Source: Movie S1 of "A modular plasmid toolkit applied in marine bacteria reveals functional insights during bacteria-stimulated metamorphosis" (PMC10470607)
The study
The authors adapt a modular plasmid toolkit for genetic work in marine bacteria. Their main test species is Pseudoalteromonas luteoviolacea, a bacterium whose surface biofilms prompt larvae of the tubeworm Hydroides elegans to change into juveniles.

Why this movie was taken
To test whether bacteria carrying a toolkit plasmid can be imaged live together with their animal host. Competent larvae were added to a biofilm of P. luteoviolacea in a chambered coverglass and the resulting juveniles were imaged 24 h later on an inverted microscope (10x objective). The bacteria carry a plasmid in which the constitutive CP25 promoter drives gfp. Green is GFP fluorescence, reporting the bacteria; the worms are unlabelled and seen in grey by DIC. Animal autofluorescence can also appear in the green channel; it was checked separately with a non-fluorescent NLuc strain, not shown here. Single merged view with two juveniles; 16 frames, printed clock 0 to 45 sec, about 3 s apart. Scale bar 100 µm.

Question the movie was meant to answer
Where are the labelled bacteria relative to the juveniles, and does their position change over the recording?

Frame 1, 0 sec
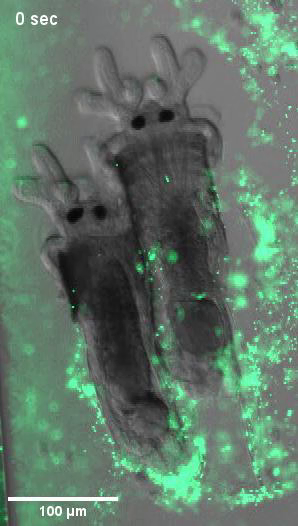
Two young *Hydroides elegans* juveniles lie side by side among the bacteria that were offered to them as larvae. In other work, *P. luteoviolacea* triggers metamorphosis with phage-tail-like injection structures (MACs) that carry an effector protein, Mif1 (PMC6748791). The larva attaches, secretes a tube, sheds its swimming cilia, turns its collar forward and develops branchial filaments (PMC8118285). Both animals have already passed that switch. Each has branching, lobed radioles in front of paired dark eyespots, a folded collar, and a tapering trunk whose dark interior is probably gut and other dense tissue. Fine lines flanking the trunks probably mark the thin tube walls.

CP25 drives gfp constitutively, so the signal reports where bacteria are, not whether they are responding to the worm. Labelled bacteria are densest around the posterior ends and along the outer flanks, in clumps and scattered points, while the crowns are nearly clear. The softer, rounder patches are probably clusters out of focus.

Several spots overlie the trunks and the gap between them. One small spot lies on the midline behind the collar of the animal with the round posterior compartment, about where a pharynx should be. A merged single view cannot tell whether these bacteria are inside the animal, between body and tube, or above or below it, and some signal could be autofluorescence. The following seconds test whether any of them move with, or independently of, the worms' tissues.

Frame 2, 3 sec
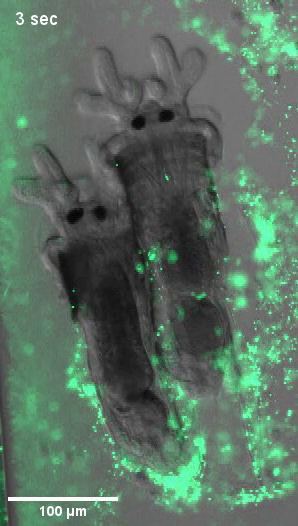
The juveniles' internal tissues are moving while their heads stay put, most likely because gut or body-wall muscle is contracting inside an anchored tube. In the animal with the longer visible trunk, the dark interior rounds off at its rear, and a notch now separates it more clearly from the paler posterior compartment. In its neighbour, the straight front edge of the round posterior compartment softens and curves. Eyespots and crowns barely shift, so this is not whole-animal withdrawal. Peristalsis would fit, but one interval cannot show a travelling wave.

Most labelled bacteria hold position, including the clumps along the flanks and between the worms. Even the spots overlying the round compartment stay as its outline changes, which suggests they are not fixed to that moving wall and may lie on the tube or in another plane. The exception is the small midline spot behind the neighbour's collar, whose bright part shifts headward by only about 1.5 µm while a faint tail now reaches toward the mouth. Bacteria in the foregut could do this, as could a clump nudged by tissue or fluid, but the step is small.

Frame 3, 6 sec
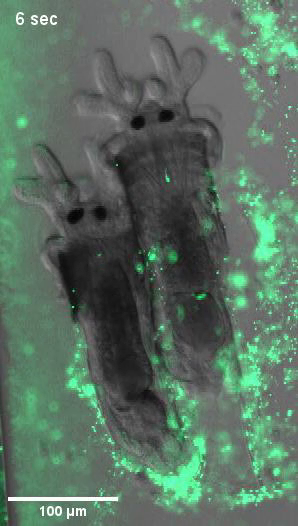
The juvenile with the round posterior compartment carries that whole compartment toward the head. Its straight front edge reappears about 7 µm ahead of where it lay at 0 s, and its rear draws forward by a similar distance and blends into the paler tissue behind. Front and rear moving together fit shortening of longitudinal muscle, or gut contents shunted forward, better than a squeeze at one end. In the other animal the notch holds, with eyespots and crowns still in place.

The labelled spots over the compartment stay within about a micrometre while the wall slides beneath or above them. This again argues against firm attachment to it.

The midline spot behind the collar brightens by about 60%, becoming a compact body with a short streak on its mouth side, while its rear limit stays where it was. Growth against a fixed rear limit is what bacteria arriving from the mouth and collecting in the pharynx would look like, though depth is unknown. A faint spot also appears at the matching site behind the other animal's eyespots. It could be bacteria beginning to gather there or entering focus, or autofluorescence.

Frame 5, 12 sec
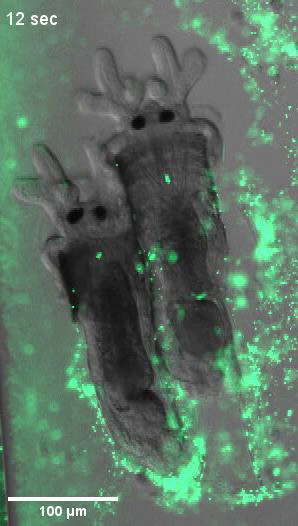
Both juveniles appear to be loading bacteria into the front of the gut. In the animal with the longer visible trunk, the midline spot behind the eyespots brightens steadily through 9 and 12 s, to about seven times its 6 s signal, without moving. In its neighbour, the spot behind the collar loses its streak and doubles in signal between 9 and 12 s, also in place. Stationary autofluorescent tissue should not brighten like this, and the body wall around each spot stays equally sharp, so bacteria accumulating in the pharynx are likelier than a focus change.

The juvenile with the round posterior compartment also contracts farther back. Between 9 and 12 s the compartment's front edge slides about 7 µm rearward, back to its 0 s place, and the compartment rounds up. The dark tissue just ahead narrows, leaving a paler gap along its outer flank. Circular muscle in the gut or body wall, squeezing in front of the compartment and pushing it back, would explain this. The eyespots and crown stay still, so the movement is internal. The labelled spot at the junction does not follow and now lies ahead of the edge, so it is not attached to that wall.

In the neighbour, the dark interior and the cap behind it push about 3 µm rearward at 9 s and return by 12 s.

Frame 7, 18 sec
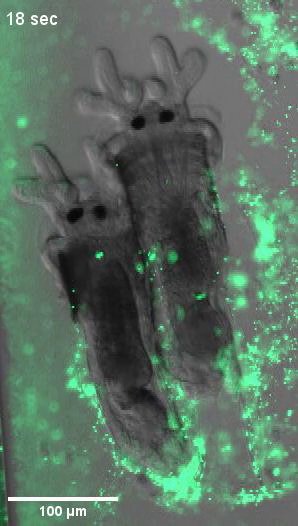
The juvenile with the round posterior compartment probably swallows the bacteria gathered behind its collar. At 15 s the midline spot stretches along the body axis, its rear end reaching about 6 µm farther from the mouth, and by 18 s only about 5% of its signal remains. Nearby clusters stay bright, so bleaching is unlikely, and the thoracic tissue around it keeps its sharpness, so loss of focus is less likely than transport. No labelled body is seen farther back; the dark tissue may hide it or the bacteria may have dispersed, so the destination is inferred. In its neighbour, the spot behind the eyespots keeps filling and becomes two-lobed in place.

Farther back, the squeeze shifts to the junction in front of the round compartment. The straight front edge persists at 15 s, then by 18 s gives way to a tapered shoulder with one flank pinched inward, while the dark tissue ahead widens and rounds off. Relaxation ahead with constriction behind would fit a contraction passing rearward, perhaps peristalsis, but body-wall bending could contribute. The labelled spot at the junction again stays put. In the neighbour, the rear of the dark interior pulls headward by about 4 to 5 µm, opening a paler cleft at the notch. The outer clumps remain stationary.

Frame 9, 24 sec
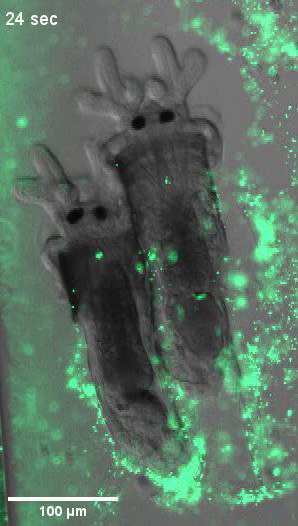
The juvenile with the round posterior compartment starts refilling the place it had just emptied. The midline spot behind the collar reappears at 21 s and by 24 s is two-lobed and has recovered a little over 40% of the signal it had before the loss. Return as a small spot that grows fits a fresh batch of bacteria collecting in the pharynx better than one clump rocking back into focus, though its depth is still unknown. In the neighbour, the spot behind the eyespots stays bright, with no loss yet.

The same animal releases the squeeze at the junction. The pinched flank smooths out by 21 s, and by 24 s the straight front edge is back, with the compartment broad in front and tapering into a longer, narrower rear. Relaxation at the junction with narrowing farther back fits a contraction that has passed rearward, as in peristalsis, though elastic recoil or a shift of gut contents could give the same shape.

The labelled spots at the junction and over the compartment keep their places. In the neighbour, the notch holds, and the surrounding bacterial clumps stay put.

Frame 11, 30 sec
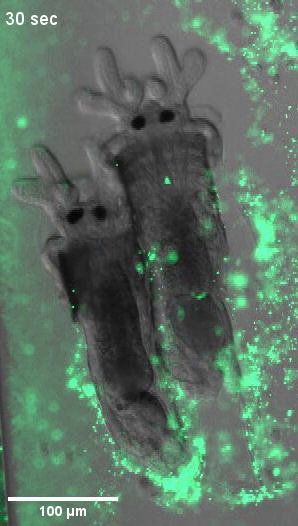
The animal with the longer visible trunk abruptly clears the midline spot behind its eyespots. The spot reaches its brightest at 27 s, about a third above its 24 s signal, and is gone by 30 s, with no matching spot nearby. Filling over some 20 s and emptying within one 3 s interval fits a pharynx that collects bacteria and then swallows them. Neighbouring points and tissue texture are unchanged, so bleaching or defocus explains the loss poorly, and fixed autofluorescent tissue does not explain it. The exit itself fell between frames, so its direction was not seen. In the same animal the rear of the dark interior rounds off and the cleft at the notch opens at 27 s, then partly closes by 30 s; whether this gut movement is linked to the clearance is unknown.

In the other juvenile, the spot behind the collar keeps growing, and its rear side becomes flat at a fixed level, as if bacteria were held against a closed constriction, which is a guess. Its posterior compartment becomes slightly rounder than its tapered 27 s shape while the front edge stays straight, consistent with another contract-and-relax cycle. The surrounding clumps remain stationary.

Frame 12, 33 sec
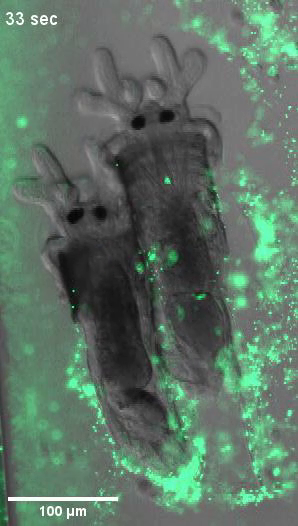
Both juveniles pull internal tissue toward the head this interval, while the eyespots and surrounding bacteria stay put. In the animal with the longer visible trunk, the rounded rear of the dark interior retracts by about 3 µm. The dark, rounded cap behind it follows only part of the way, so the pale cleft between them widens. Shortening of longitudinal muscle in the gut or body wall would fit.

In the neighbour, the posterior compartment's front edge slides about 2 µm headward, and its rear tapers again. The labelled spot at that edge stays still. The edge lay about 5 µm behind this spot at 12 and 15 s and now lies just ahead of it. The wall therefore moves back and forth past a stationary clump, which favours bacteria on the tube or in another plane.

The two pharynges are out of step. The site behind the first animal's eyespots stays empty, while the spot behind the neighbour's collar remains full and in place. A shared focus drift should have affected both, so each animal is more likely filling and emptying on its own schedule.

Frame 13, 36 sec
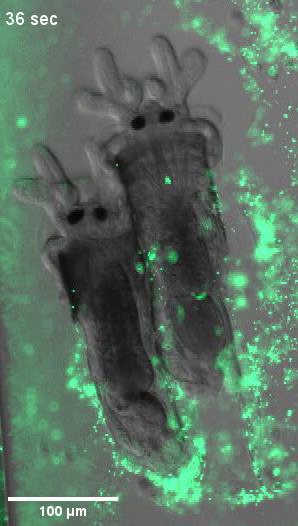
The juvenile with the longer visible trunk reverses its headward pull. The rear of its dark interior swells back by about 3 µm and meets the dark cap behind it, so the pale cleft that widened at 33 s largely closes. Relaxing longitudinal muscle or gut contents flowing back would fit; either way, the tissue is cycling in place.

In its neighbour, the posterior compartment slips about 2 to 3 µm rearward and fills out, but its front edge stays straight and its outer flank is not drawn in. The strong pinch seen at this junction at 18 s is therefore not repeated here, and the change looks like a small shift or relaxation. The labelled spot at the junction keeps both its place and its shape as the edge moves, so it shows no sign of contact with the wall.

The midline spot behind this animal's collar is again about as bright as it was before it vanished at 18 s, so refilling has taken roughly 18 s. The site behind the other animal's eyespots remains empty, and the outer bacterial clumps stay stationary.

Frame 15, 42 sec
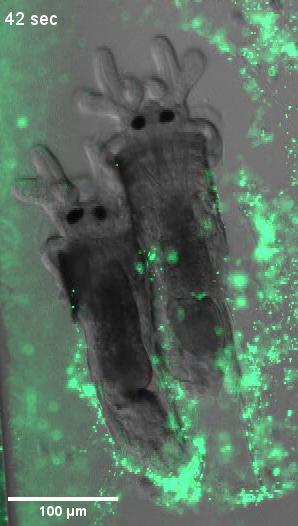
The juvenile with the round posterior compartment probably swallows a second time. The midline spot behind its collar draws out along the body axis by 39 s, its rear end again reaching about 6 µm farther from the mouth, and is gone by 42 s. Nearby clusters keep their signal and the tissue around it stays sharp, so bleaching or defocus fits poorly. The same sequence of growing, stretching rearward and vanishing ended at 18 s, 24 s earlier, so this looks like a repeated fill-and-empty cycle. No labelled body appears farther back, so arrival in the gut is inferred.

Farther back, the same animal's compartment drifts only about 2 µm rearward, with its front edge straight throughout and no pinch at the junction. The first clearance coincided with a strong pinch there, so the two movements are not tightly coupled. The labelled spot at the junction keeps its shape and place.

In the neighbour, the site behind the eyespots is still empty. The rear of the dark interior and its cap shift headward together by about 2 to 3 µm, and the outer bacterial clumps remain stationary.

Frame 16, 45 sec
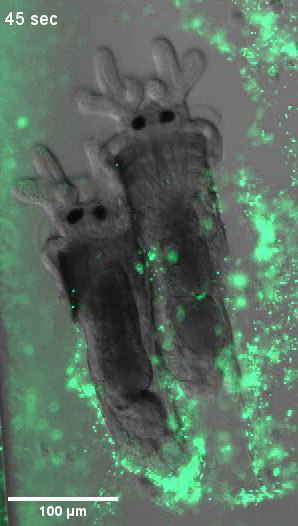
Both juveniles may be starting to collect bacteria again: faint labelled spots appear behind one collar and behind the neighbour's eyespots, at the same midline sites as before. Each has only a few percent of its earlier peak. Faint starts at these sites led to growing spots earlier in the recording, so new batches gathering in the pharynx fit better than the old clumps drifting back, but one frame cannot show growth.

Gut or body-wall movement is now slight. The round compartment's front edge moves about 2 µm headward and stays straight, and the dark tissue ahead shows no new squeeze. The spots at the junction and over the compartment stay put. In the neighbour, the rear of the dark interior and its cap ease back by 1 to 2 µm, probably relaxing.

Over these 45 s, most labelled bacteria remain stationary around the posterior ends and flanks while the juveniles' tissues cycle among them. The exceptions are the two midline spots, which fill over many seconds and empty within about 3 s, twice in one animal and once in the other. Repeated ingestion is the best reading, although depth and passage into the deeper gut are not shown.

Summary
In other work, *P. luteoviolacea* triggers *Hydroides* metamorphosis through MACs (PMC6748791). Both animals here are already juveniles, with radioles, collars and eyespots, and probably thin tubes. CP25-driven GFP reports bacterial position, not response. Over 45 s the heads stay anchored and most bacterial clumps stay fixed, but each animal has one midline spot, about where the pharynx should be, that fills and empties. Behind the collar of the animal with the round posterior compartment, the spot grows to 12 s, stretches rearward at 15 s and nearly vanishes by 18 s. It regrows from 21 to 36 s, stretches again at 39 s and is gone by 42 s. Behind the neighbour's eyespots, a spot grows from 6 to 27 s and is gone by 30 s. Faint signal is back at both sites at 45 s. Bacteria collecting in the pharynx and then being swallowed explain this best. Meanwhile internal tissues contract and relax. The round compartment moves about 7 µm headward by 6 s and back by 12 s, its junction pinches once at 18 s and releases by 24 s, and later shifts are only 2 to 3 µm. The neighbour's dark interior shuttles by 3 to 5 µm. Gut peristalsis is likely, though body-wall muscle could contribute.

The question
The movie answers this largely. Labelled bacteria are densest around the posterior ends and along the flanks and are sparse around the crowns, with some signal overlying both trunks. That pattern is almost unchanged at 45 s. Spots at the junction and over the compartment hold position while tissue moves past them (6, 12 s), so they are probably on the tube or in another plane. The two midline spots do change: they build up over roughly 18 to 21 s and clear within about 3 s, twice in one animal and once in the other. Rearward stretching precedes both losses in the first animal. Steady neighbouring signal and sharp surrounding tissue argue against bleaching and defocus, and fixed autofluorescent tissue would not fill and empty. Ingestion is therefore the best reading, but it is inferred: a single merged view gives no depth, and no labelled body is followed into the deeper gut, where dark tissue could hide it.

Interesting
First, the pharynx seems to work in batches. Losses in one animal are 24 s apart, and the two animals are out of step, so each probably swallows on its own schedule. Confidence is moderate for batch swallowing and low for the period, with only one full interval. In *Platynereis* postlarvae, a muscular pharynx and a contracting foregut–midgut sphincter handle food (PMC4307165). Longer, faster confocal recordings with a gut-lumen dye, and the non-fluorescent bacterial strain, would test depth, identity and timing.

Second, the posterior gut may or may not move in step with swallowing. The junction pinches at 18 s, as the first batch disappears, but not at 42 s, when the second does. A single pinch cannot establish a sphincter or a rhythm. Minutes-long recordings with kymographs of both sites, plus a muscle relaxant, would test coupling.

Third, bacteria are sparse around the crowns and dense posteriorly. Ciliary currents or grazing may clear the front, which probable ingestion makes more plausible, or tube material may hold bacteria behind; equally, the crowns may simply lie above the biofilm plane or the biofilm may have been patchy. The pattern is clear, the cause a guess. Three-dimensional imaging from settlement onward, with tracer beads and inert tube-shaped controls, would separate these.

